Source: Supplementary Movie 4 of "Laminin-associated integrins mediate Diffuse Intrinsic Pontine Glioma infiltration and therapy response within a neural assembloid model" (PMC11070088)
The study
DIPG is an infiltrative brainstem tumour, mostly of children. The authors ask which extracellular matrix proteins and integrin receptors matter for how patient-derived DIPG cells adhere, migrate and respond to therapy, using coated 2D plastic and a tumour spheroid-neural organoid model.

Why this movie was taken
It is one of a set of four comparing coatings (laminin, fibronectin, collagen-IV, collagen-I). One spheroid of SU-DIPG-XIII-FL cells, a patient-derived culture from a frontal lobe metastasis, was placed on tissue culture plastic coated with collagen-I (50 µg/mL). No integrin knockdown is described for this movie. Single-panel brightfield, no fluorescent marker; the dark round object is the spheroid. Frames every 20 min over 24 h (73 frames), live-cell inverted microscope, 20X objective. Scale bar 200 µm; no clock is printed.

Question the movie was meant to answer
How does the spheroid, and the cells in it, behave on a collagen-I-coated surface over 24 h, in terms of adhesion, spreading and migration?

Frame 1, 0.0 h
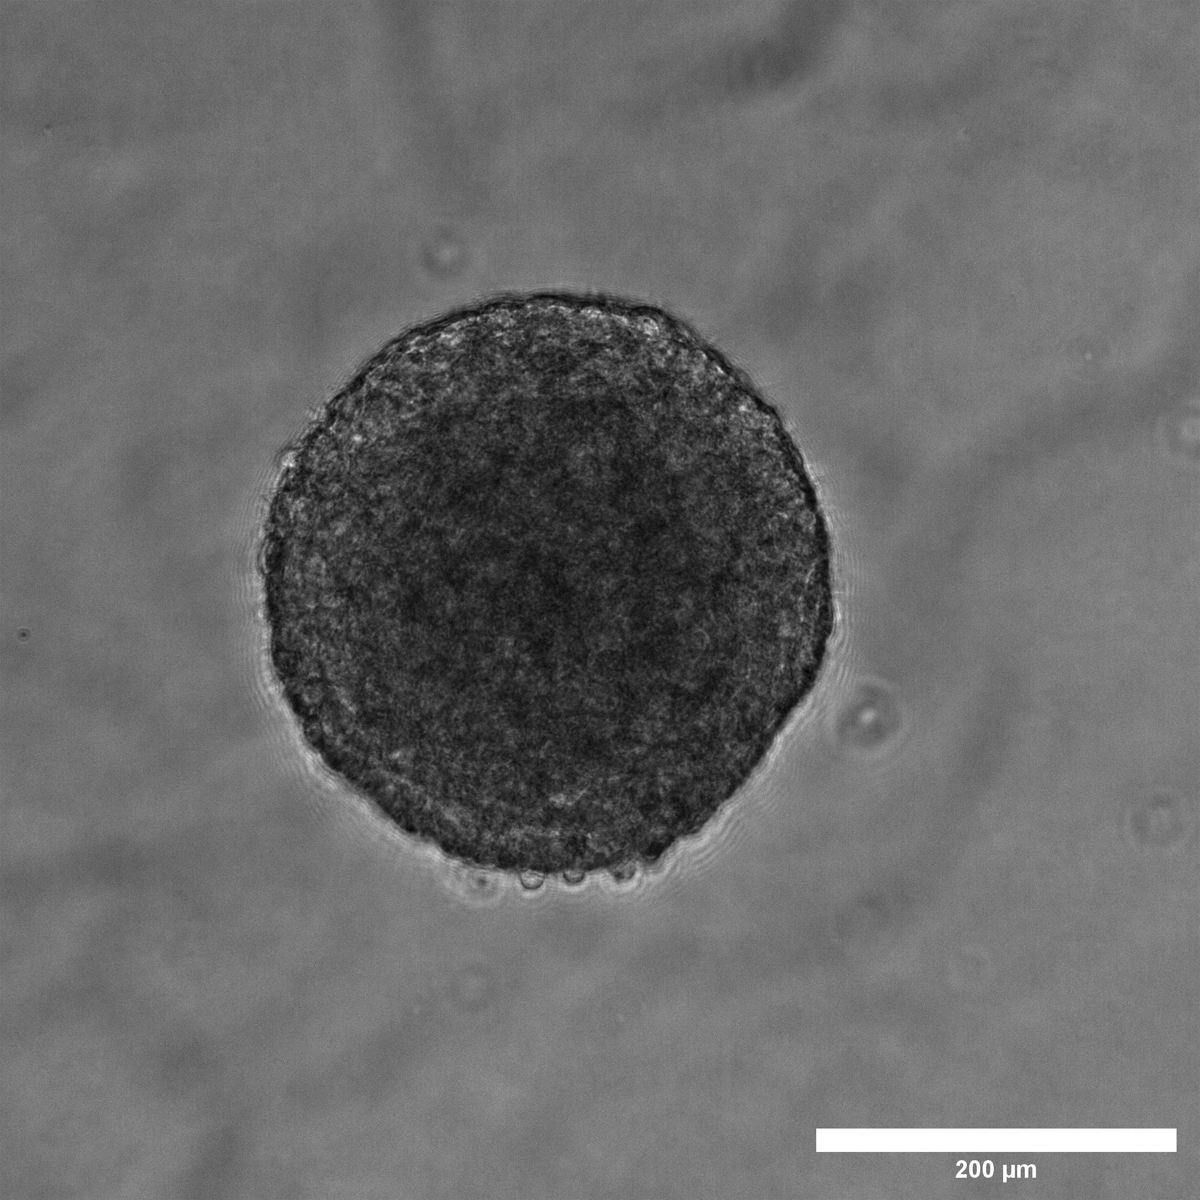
The tumour cells are packed into a compact ball about 320 µm across, held together by cell-cell contacts and probably by matrix they have secreted themselves; the stacked cells scatter and absorb enough light to make the core almost opaque. To leave it, cells at the base must grip the coating. In other cells, collagen-I is bound mainly by β1 integrins such as α1β1 and α2β1, which cluster, link to actin through talin and vinculin, and signal through FAK and Src, so that protrusions gain traction and pull the cell outward. Collagen-I is sparse in normal brain parenchyma, lying mostly around larger vessels and in the meninges, so these glioma cells may or may not carry suitable receptors. The test is whether surface adhesion can outcompete the cohesion of the spheroid, giving spreading and outward migration.

At this moment cohesion dominates. The margin is smooth and nearly circular, with no visible outgrowth and no cells on the surrounding collagen; because the focus lies on the ball's margin, probably well above the coating, very thin lamellae at the base could be missed. A few round bodies, up to roughly 14 µm wide, bulge from one edge; they are probably loosely held or dying cells, or large blebs, rather than migrating cells. A single frame cannot show whether the spheroid is anchored or merely resting on the coating.

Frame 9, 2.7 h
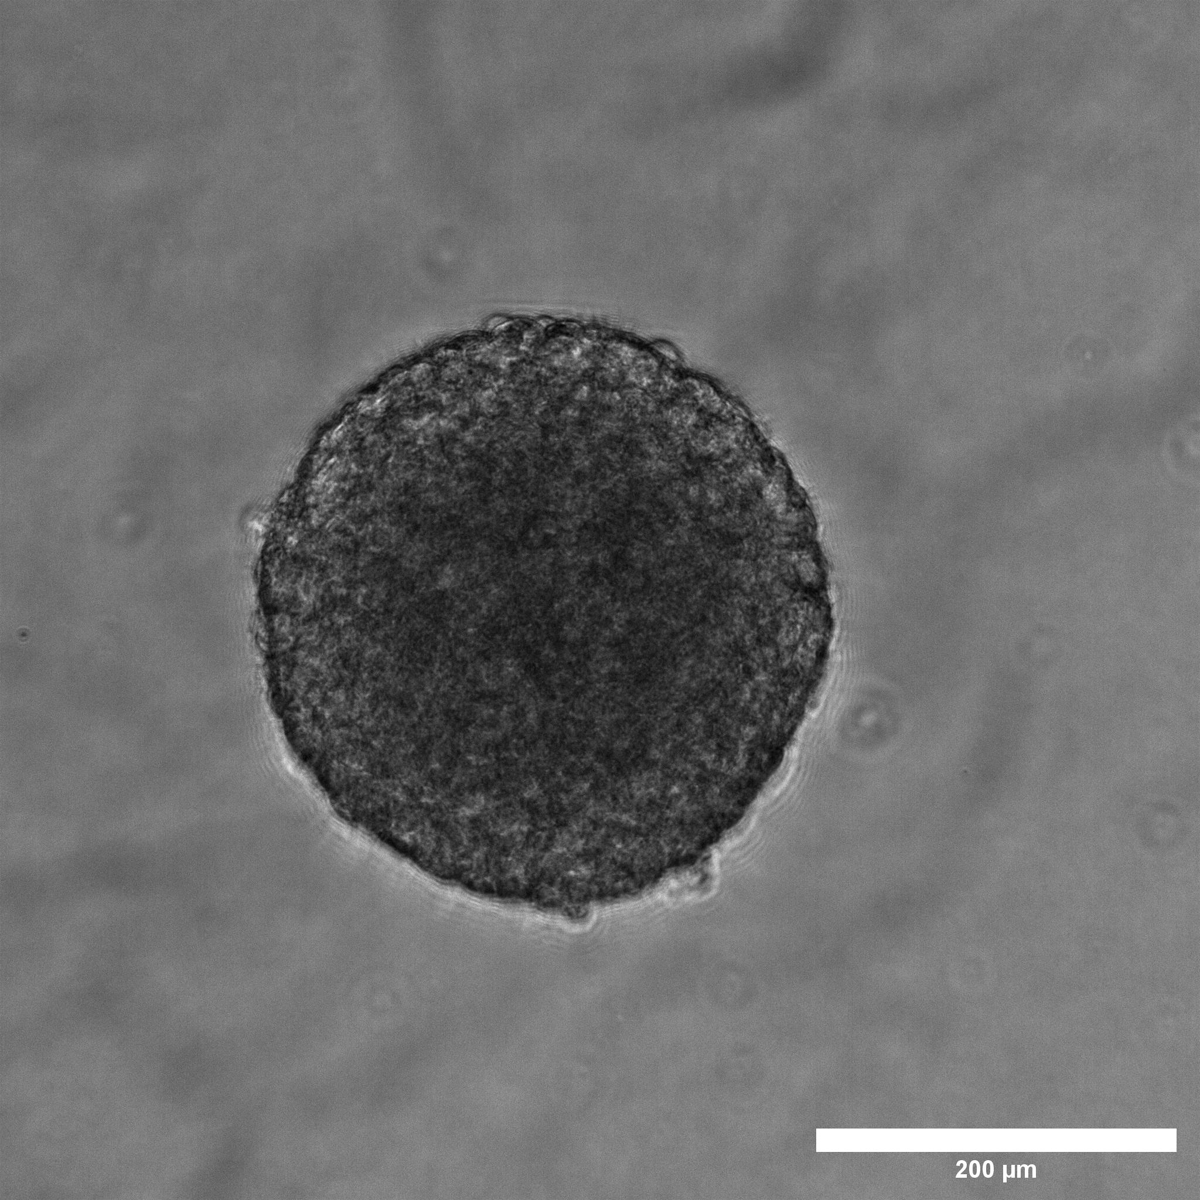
The spheroid is still behaving as one cohesive body, and the collagen-I is not holding it firmly. Its centre shifts about 14 µm across a stationary substrate, while the bodies on its margin travel in the same rotational sense, which fits a turn of roughly 10°. That answers the question left open at the start: any integrin-collagen bonds at the base are probably too few or too short-lived to pin it. The movement could come from uneven traction by basal cells, or passively from medium currents or settling; the movie cannot separate these.

Spheroid diameter is almost unchanged, and no flattened skirt or outgoing cells appear, so there is no spreading yet. The margin has become more lobed, with rounded, cell-sized bulges on two opposite sides. Surface cells may be loosening or blebbing, although rolling could simply have brought other cells into profile. They lack the thin, flat protrusions expected of cells gripping the coating.

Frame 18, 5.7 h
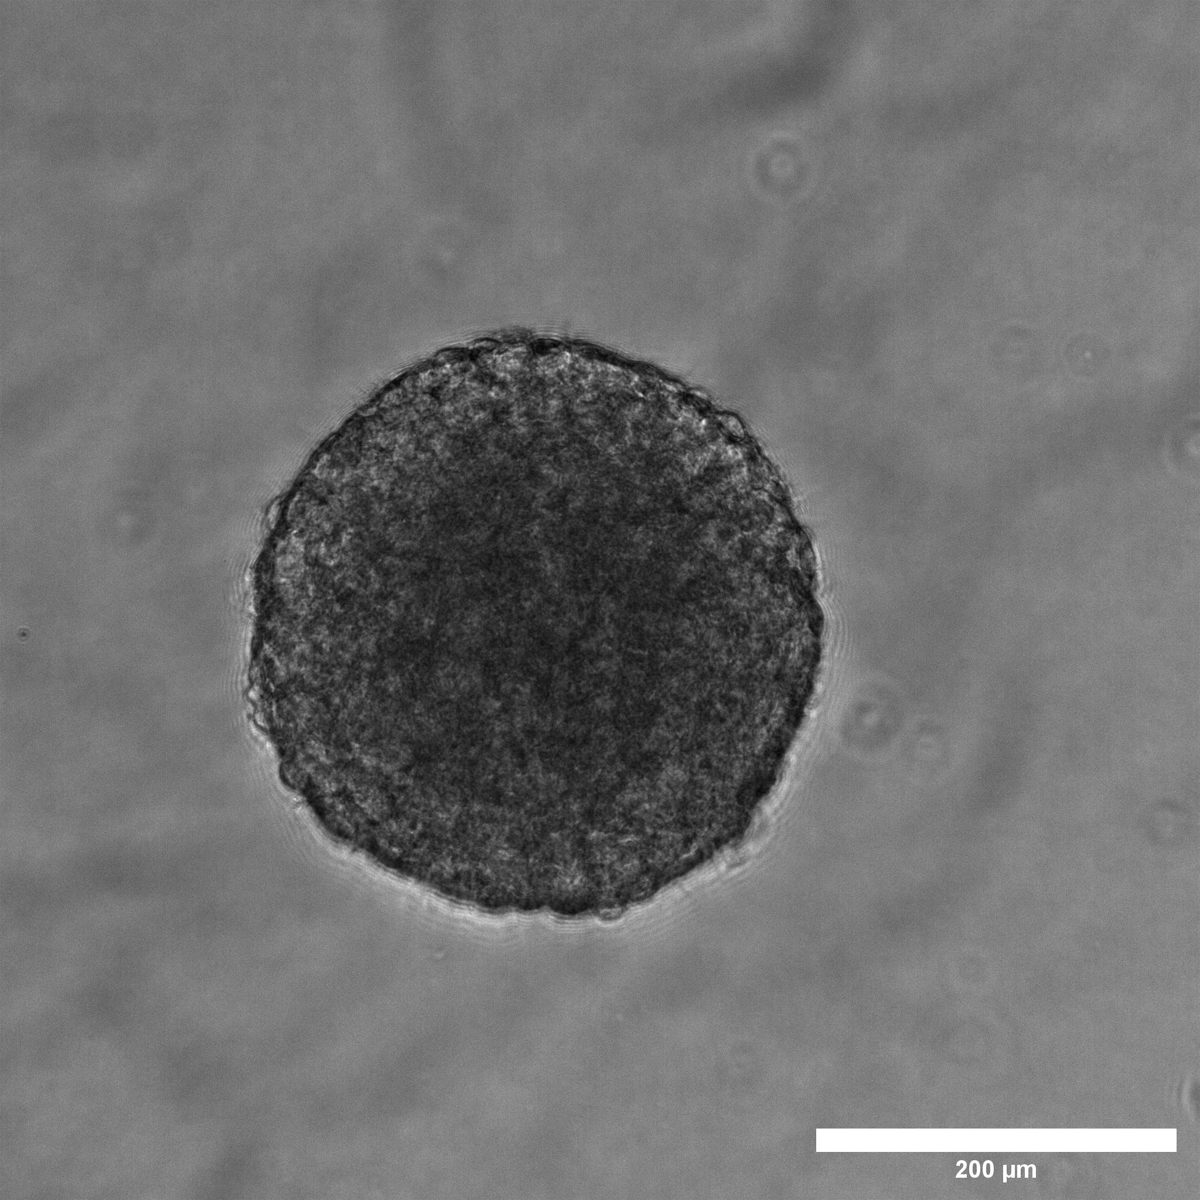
The tumour cells remain one cohesive ball, and after almost six hours collagen-I has drawn none of them outward. The diameter holds at about 320 µm, with no flattened skirt at the base and no cells crawling onto the coating.

The ball keeps turning as a unit. The texture of its cells rotates a further 11-12° in the same sense as before, equally near the rim and deeper in, and bodies on the margin travel the same way. That supports the in-plane turn suggested earlier and argues against local rearrangement of surface cells as its main cause. The centre also shifts about 10 µm, mostly before 4.0 h, then wobbles by a few micrometres. A ball free to turn and slide cannot be firmly anchored; the drive could be uneven traction by basal cells, or passive forces from the medium.

One rounded body moves along the margin and lies flatter against it after 4.7 h. It may have been drawn back into the ball or rolled partly out of profile. New out-of-focus round bodies beyond the spheroid look like floating cells or debris, not migrants.

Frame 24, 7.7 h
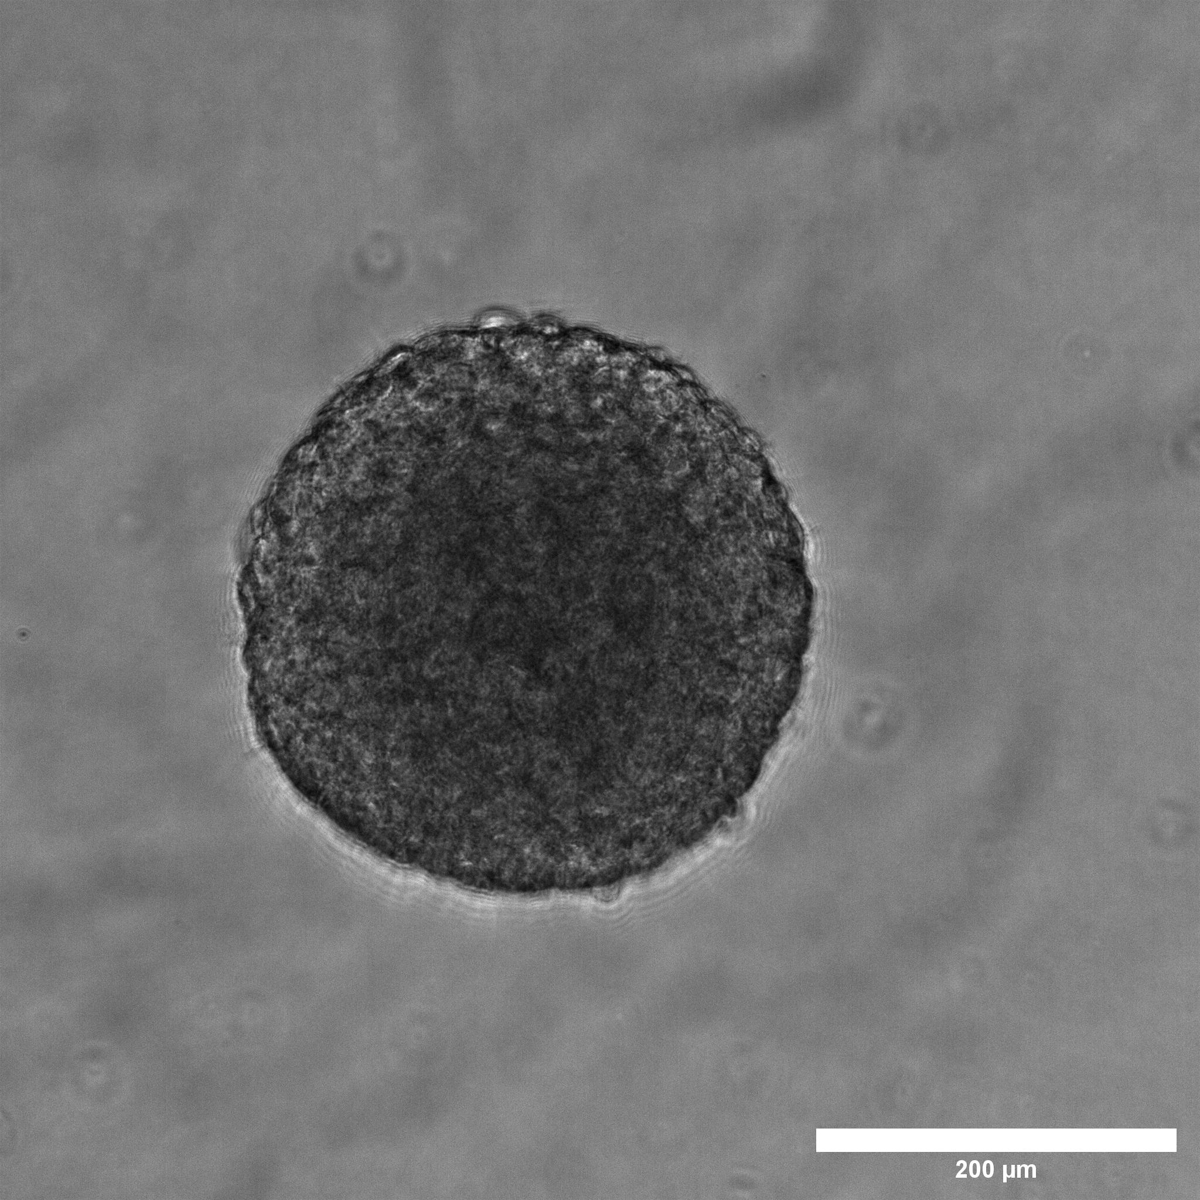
The tumour cells still behave as one cohesive ball with no firm hold on the collagen-I. Against marks that stay put, the spheroid's centre moves about 12 µm, mostly in one direction rather than wobbling. Its cell texture turns only about 5° in this interval, in the same sense as before, so sliding or rolling now outweighs the in-plane turn. Basal cells could be pulling unevenly through short-lived adhesions, but passive transport is just as plausible: an out-of-focus round body, apparently the same one throughout, drifts some 230 µm through the medium, although not in quite the same direction.

Diameter stays near 320 µm, with no basal skirt or outgoing cells, so the movement is not spreading. By 7.7 h, two rounded bodies stand out on one margin where it had been flatter 20 min earlier. They may be cells rounding up or being extruded, large blebs, or cells tilted into profile; nothing yet shows them gripping the coating.

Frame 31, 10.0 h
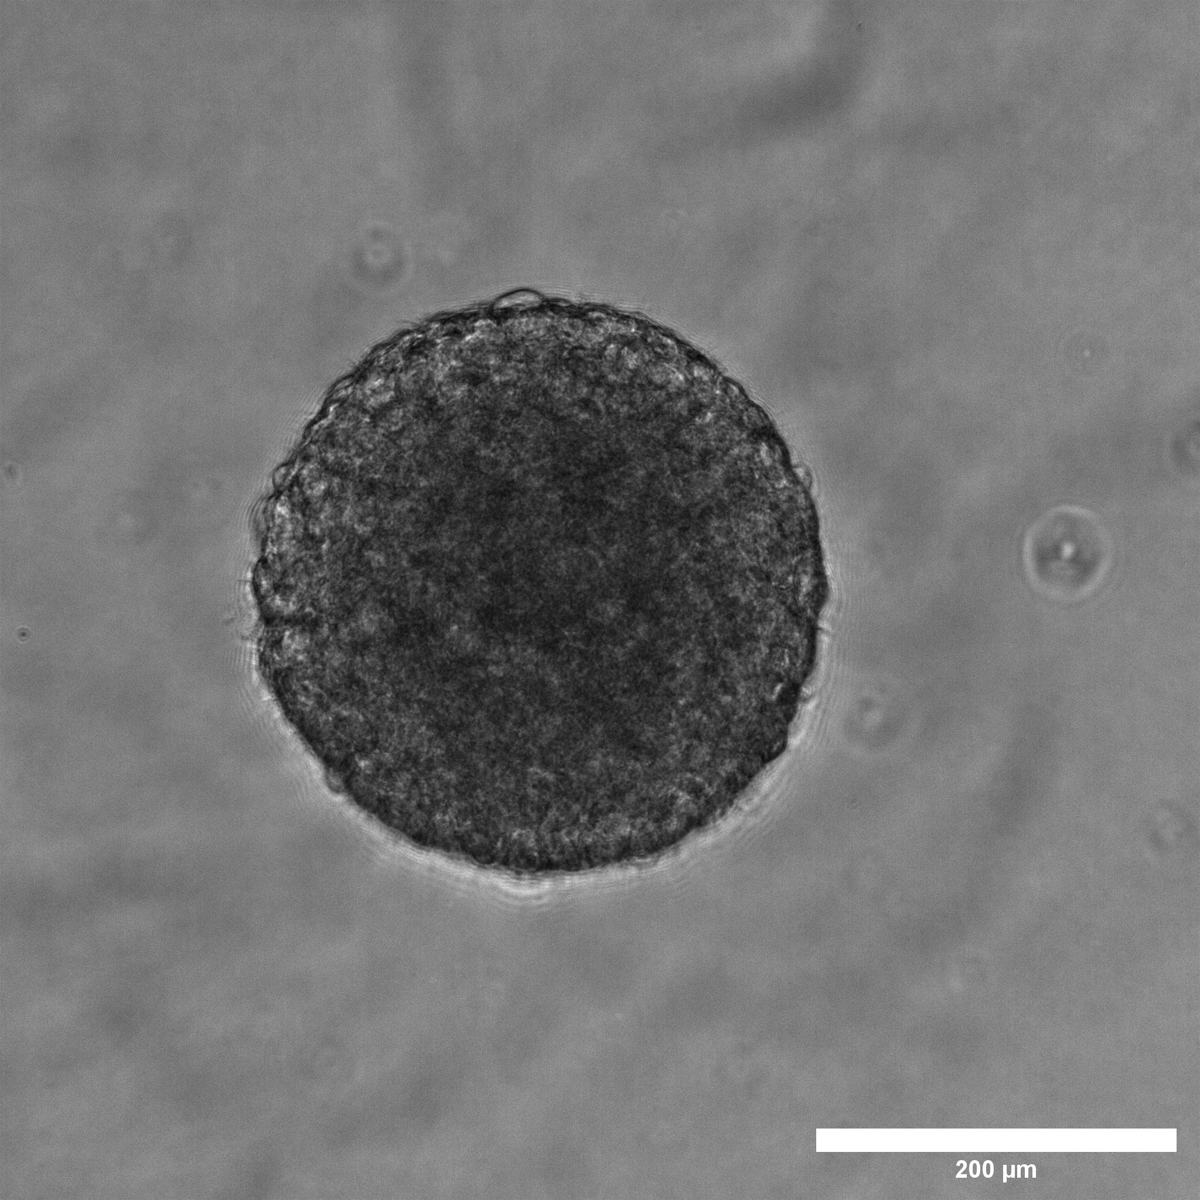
The spheroid is still cohesive and mobile on collagen-I: it travels about 15 µm without spreading. The drift is slow until about 8.7 h, then faster, and it does not reverse. Such a steady path fits basal cells making and releasing weak adhesions with uneven traction, but slow sliding or rolling would look the same. A round body, probably a floating cell or debris, moves about 70 µm between 9.7 and 10.0 h, roughly opposite to the spheroid's drift. The medium is therefore probably moving, but a simple uniform current does not explain the spheroid's path.

Diameter remains about 318 µm, and no cell has crawled onto the coating. The two marginal bodies seen at 7.7 h give way to one prominent round body, then to a low dome nearly 30 µm wide; elsewhere another bulge swells, recedes and reappears before disappearing by 9.7 h. Blebbing, cells shifting within the surface layer, or rolling could explain this turnover. None of these bulges becomes a flat protrusion, so adhesion still has not overcome cohesion.

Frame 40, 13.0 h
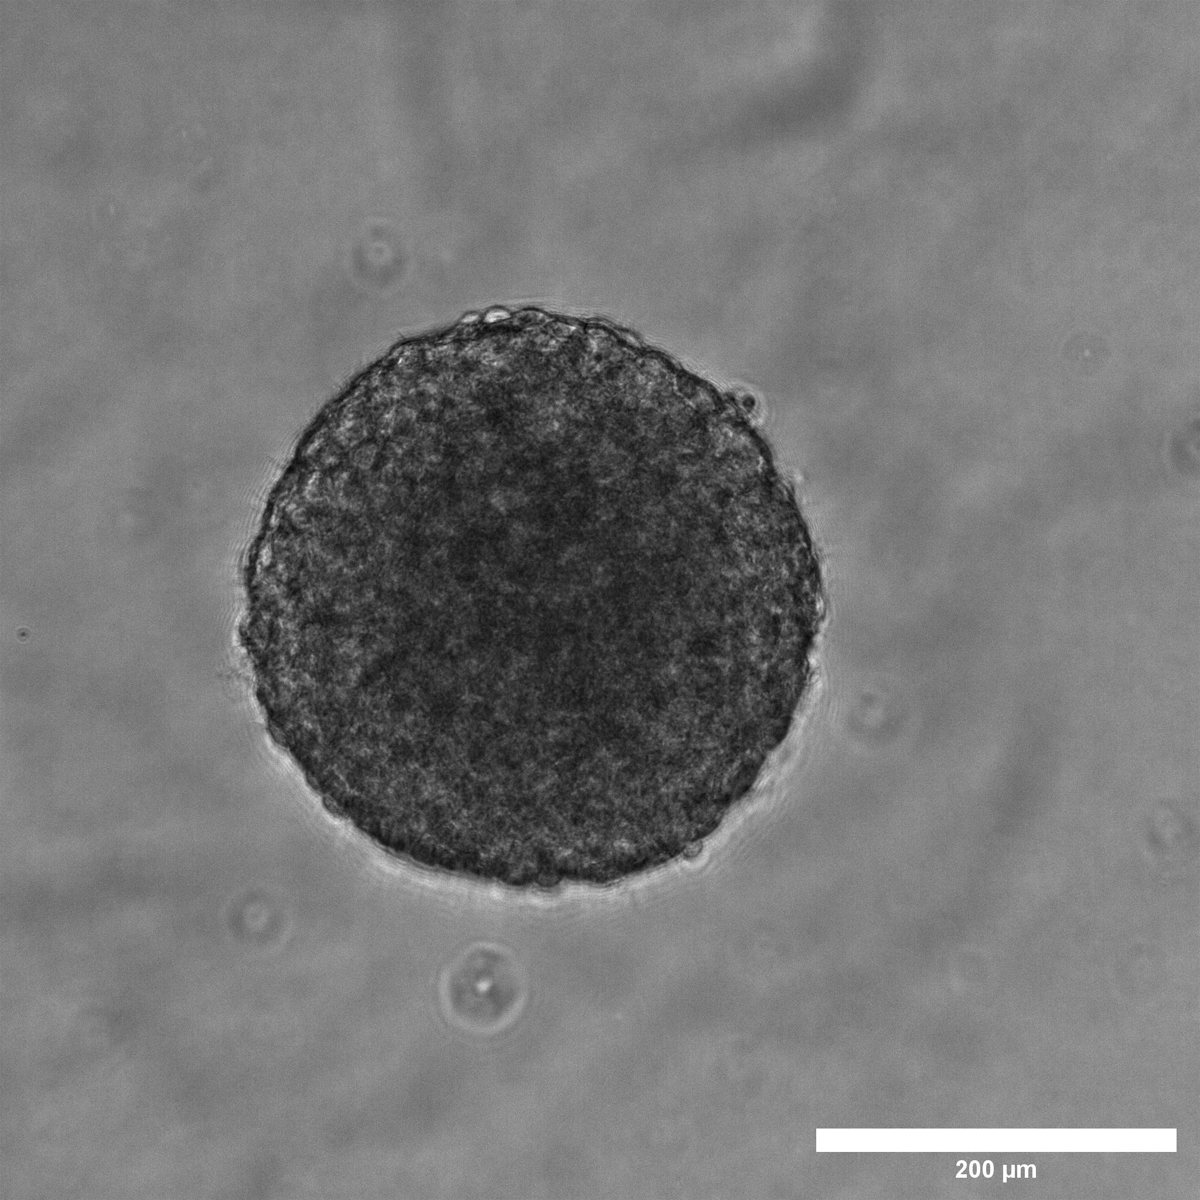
The tumour cells still hold together rather than move onto the collagen-I, and after 13 hours the spheroid itself remains mobile. Its centre shifts only a few micrometres until about 11.3 h, then moves roughly 10 µm the other way by 13.0 h. A round body, probably a floating cell or debris, that had crossed more than 300 µm of medium by 10.7 h comes to rest by 12.0 h, while the spheroid keeps moving. Current alone therefore explains the late drift less well; uneven pulling through weak basal adhesions or slow rolling remains possible.

Diameter is still about 320 µm, with no basal skirt or outgoing cells. The low dome seen at 10.0 h rounds up, persists for over two hours while creeping along the margin, and has flattened or left profile by 13.0 h. That lifetime makes a single bleb unlikely and favours a rounded surface cell. A small dark body, about 10 µm across, now sits on the margin: perhaps an extruded or dying cell, or captured debris.

